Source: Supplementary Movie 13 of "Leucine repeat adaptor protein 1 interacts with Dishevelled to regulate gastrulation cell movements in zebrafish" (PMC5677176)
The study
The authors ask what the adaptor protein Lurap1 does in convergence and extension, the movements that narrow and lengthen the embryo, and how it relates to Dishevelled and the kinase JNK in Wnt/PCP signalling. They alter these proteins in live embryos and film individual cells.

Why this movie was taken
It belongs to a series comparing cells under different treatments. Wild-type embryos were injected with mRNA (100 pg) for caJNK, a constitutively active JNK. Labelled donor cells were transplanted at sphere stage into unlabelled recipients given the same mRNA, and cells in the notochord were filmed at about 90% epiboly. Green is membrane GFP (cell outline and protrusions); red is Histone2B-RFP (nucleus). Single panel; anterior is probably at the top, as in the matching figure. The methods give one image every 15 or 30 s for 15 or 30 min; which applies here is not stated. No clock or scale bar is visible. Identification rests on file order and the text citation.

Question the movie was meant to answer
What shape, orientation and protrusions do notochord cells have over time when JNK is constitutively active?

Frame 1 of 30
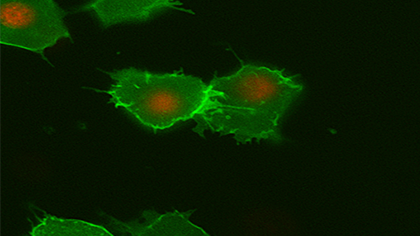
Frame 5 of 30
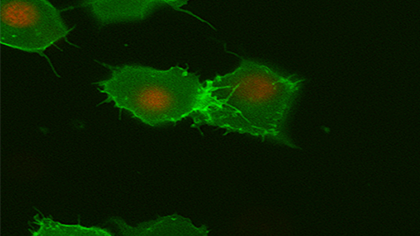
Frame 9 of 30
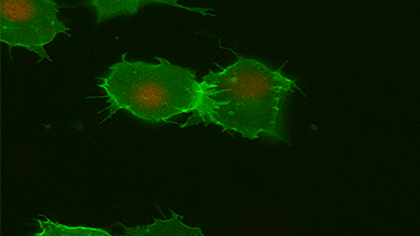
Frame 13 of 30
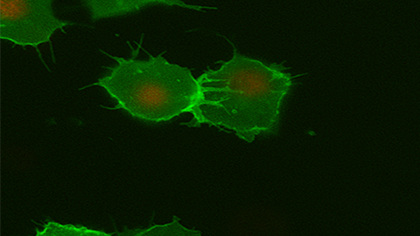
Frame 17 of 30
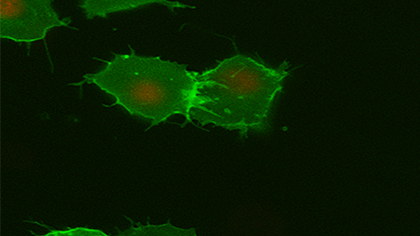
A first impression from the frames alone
Tissue around poorly elongated donors deforms like nearly area-conserving convergent extension. Seen: the small labelled fragments flanking the pair come closer mediolaterally, by roughly a fifth to a quarter. A faint fragment anterior to the left donor moves away from it, from about 60 to about 80 pixels ahead of its nucleus. The gap from that fragment to the posterior donors' edge grows by roughly a third. These are approximate readings from the contact sheets. Narrowing by about 0.8 and lengthening by about 1.35 nearly cancel, which fits in-plane convergent extension rather than drift or focus change. Inference: active JNK may impair single-cell elongation and protrusion bias while tissue strain continues, driven by recipients, neighbouring tissue or junction remodelling. The earlier summary noted only the mediolateral half and the posterior gap. The anterior fragment adds an independent extension marker.

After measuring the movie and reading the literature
Cells draw together sideways, without clear lengthening
In one fish embryo with over-active JNK, labelled landmarks around two cells draw slightly closer from side to side, but they do not consistently spread apart from front to back, so the proposed balanced narrowing and lengthening of the tissue is not shown.

The test the claim needs, dense tracking of the unlabelled tissue in caJNK and control embryos, cannot be run on these movies. What follows is one embryo and nine landmarks.

Late-gastrula dorsal tissue narrows and lengthens. The first reader proposed that this continues, nearly conserving area, around poorly elongated cells carrying active JNK, because labelled specks close in from the sides and one moves ahead.

Lengthening fails. Only 12 of 24 landmark pairs lengthen front to back, and 5 of 14 once the two leading specks are left out; 7 and 6 shorten. The anterior speck is not an independent extension marker: it crosses the dark gap toward the anterior donors while that gap shrinks from 49 to 41 pixels. Its distance to the posterior donors grows by 20%, not 35%.

Narrowing holds, but is smaller. Specks flanking the pair approach by 19-22%, chiefly because the right-hand one slides about 63 pixels, 31 more than the nuclei predict. Yet 24 of 27 pairs shorten sideways, and 12 of 14 without the two leading specks, by a median of 8%. This corrected my first view that one speck explained nearly everything. Pairs share landmarks, so these counts are descriptive.

Strain fits agree. Four specks give 0.80 by 1.15 but are unconstrained under resampling. Without the two leading specks the fit is 0.92 by 1.01. Five nuclei give 0.94 by 1.04: narrowing is consistent, lengthening is not distinguishable from none. That last fit, with determinant 0.98, still permits a small area-conserving strain. The same kind of fit on the wild-type notochord movie finds lengthening of 1.30 over 60 frames, with large scatter, from 18 of 20 dots. Interval and scale are unknown for the caJNK movie, so rates cannot be compared. No mosaic movie opened, 0 of 4, has enough landmarks for a repeat.

What is seen is modest narrowing with uneven speck motion. Cause is untested: speck identity, depth, behaviour of unlabelled cells, tissue forces and JNK's role are inference.

The paper contains a partial precedent. At 50 pg, caJNK gives no obvious convergent extension defect in wild-type embryos, while 100 pg, the dose here, disrupts protrusion bias. But the low dose does not significantly raise the ATF2 reporter, so the two do not establish uncoupling. Figure 8 covers caJNK cells for centriole position only. The nearest opened paper, PMC8481280, maps mediolateral compaction with axial expansion of dorsal tissue at this stage. What is left as new is a small narrowing in one caJNK mosaic, too little to claim separation of cell shape from tissue movement.

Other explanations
1) Small but genuine, nearly area-conserving convergent extension, about 0.94 x 1.04 (about 22%). For: nuclei-only det 0.98 and the sense seen in WT Movie 3. Against: its AP range includes 1 (0.98-1.08); only 4 of 9 nuclei pairs lengthen; the anterior gap shrinks.
2) Narrowing is apparent only, from nuclei or cells tilting, sinking or migrating individually at different depths (about 10%). For: three nuclei are out of focus and bright nuclei fade by about half (122 to 66, 96 to 53; bleaching and defocus not separated). Against: 12 of 14 pairs shorten without A and R.
3) Convergent extension of about 0.8 x 1.35 as claimed (about 2%). Against: 1.35 measures 1.2; nuclei exclude it.
4) Pure rigid drift (about 1%). Against: distances change well beyond 3 px localisation error.

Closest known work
PMC8481280 (passages opened; nearest): SAME: dorsal mediolateral compaction at 8-10 hpf, covering this stage, by nuclear tracking; DIFFERENT: normal and C59-treated embryos, 110-micron domains, AP expansion found, no caJNK. Left as new: only a 6-8% narrowing among nine landmarks in one caJNK mosaic.
PMC5677176 (source, opened): SAME: normal gross CE with 50 pg caJNK, randomised protrusions with 100 pg; DIFFERENT: no strain, dose mismatch.
PMC5882663 (passages opened): SAME: relates cell polarity, intercalation and axial extension; DIFFERENT: Gon4l, where polarity and intercalation fall together.
PMC8327291, PMC7250581 (search summaries only): tissue interactions in elongation; PCP/Nodal in CE; no caJNK strain seen in the summaries.

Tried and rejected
My first reading, that narrowing came almost wholly from R, was rejected by the pair count: it persists in 12 of 14 pairs without A and R, at smaller size. Path-optimised track of A locked onto a cell edge and its local track failed at the end; final positions read by eye. First dimL track stuck to the image border; replaced by windowed centroids. First posterior-edge column was a relative gap; remeasured. Highest anterior-gap threshold failed. WT dots: 18 of 20, used for sign and rough size only. Nucleus separations in Movies 8 and 14 are single pairs, dx 28.5 to 31.2, dy 50.6 to 48.6, and dx 8.1 to 17.4, dy 59.7 to 52.0; neither shows CE, but neither measures strain. Migrasome search did not identify the fragments.
Tests needed but not possible here: dense tracking of unlabelled tissue; depth of landmarks; frame interval; replicate caJNK embryos; matched controls.

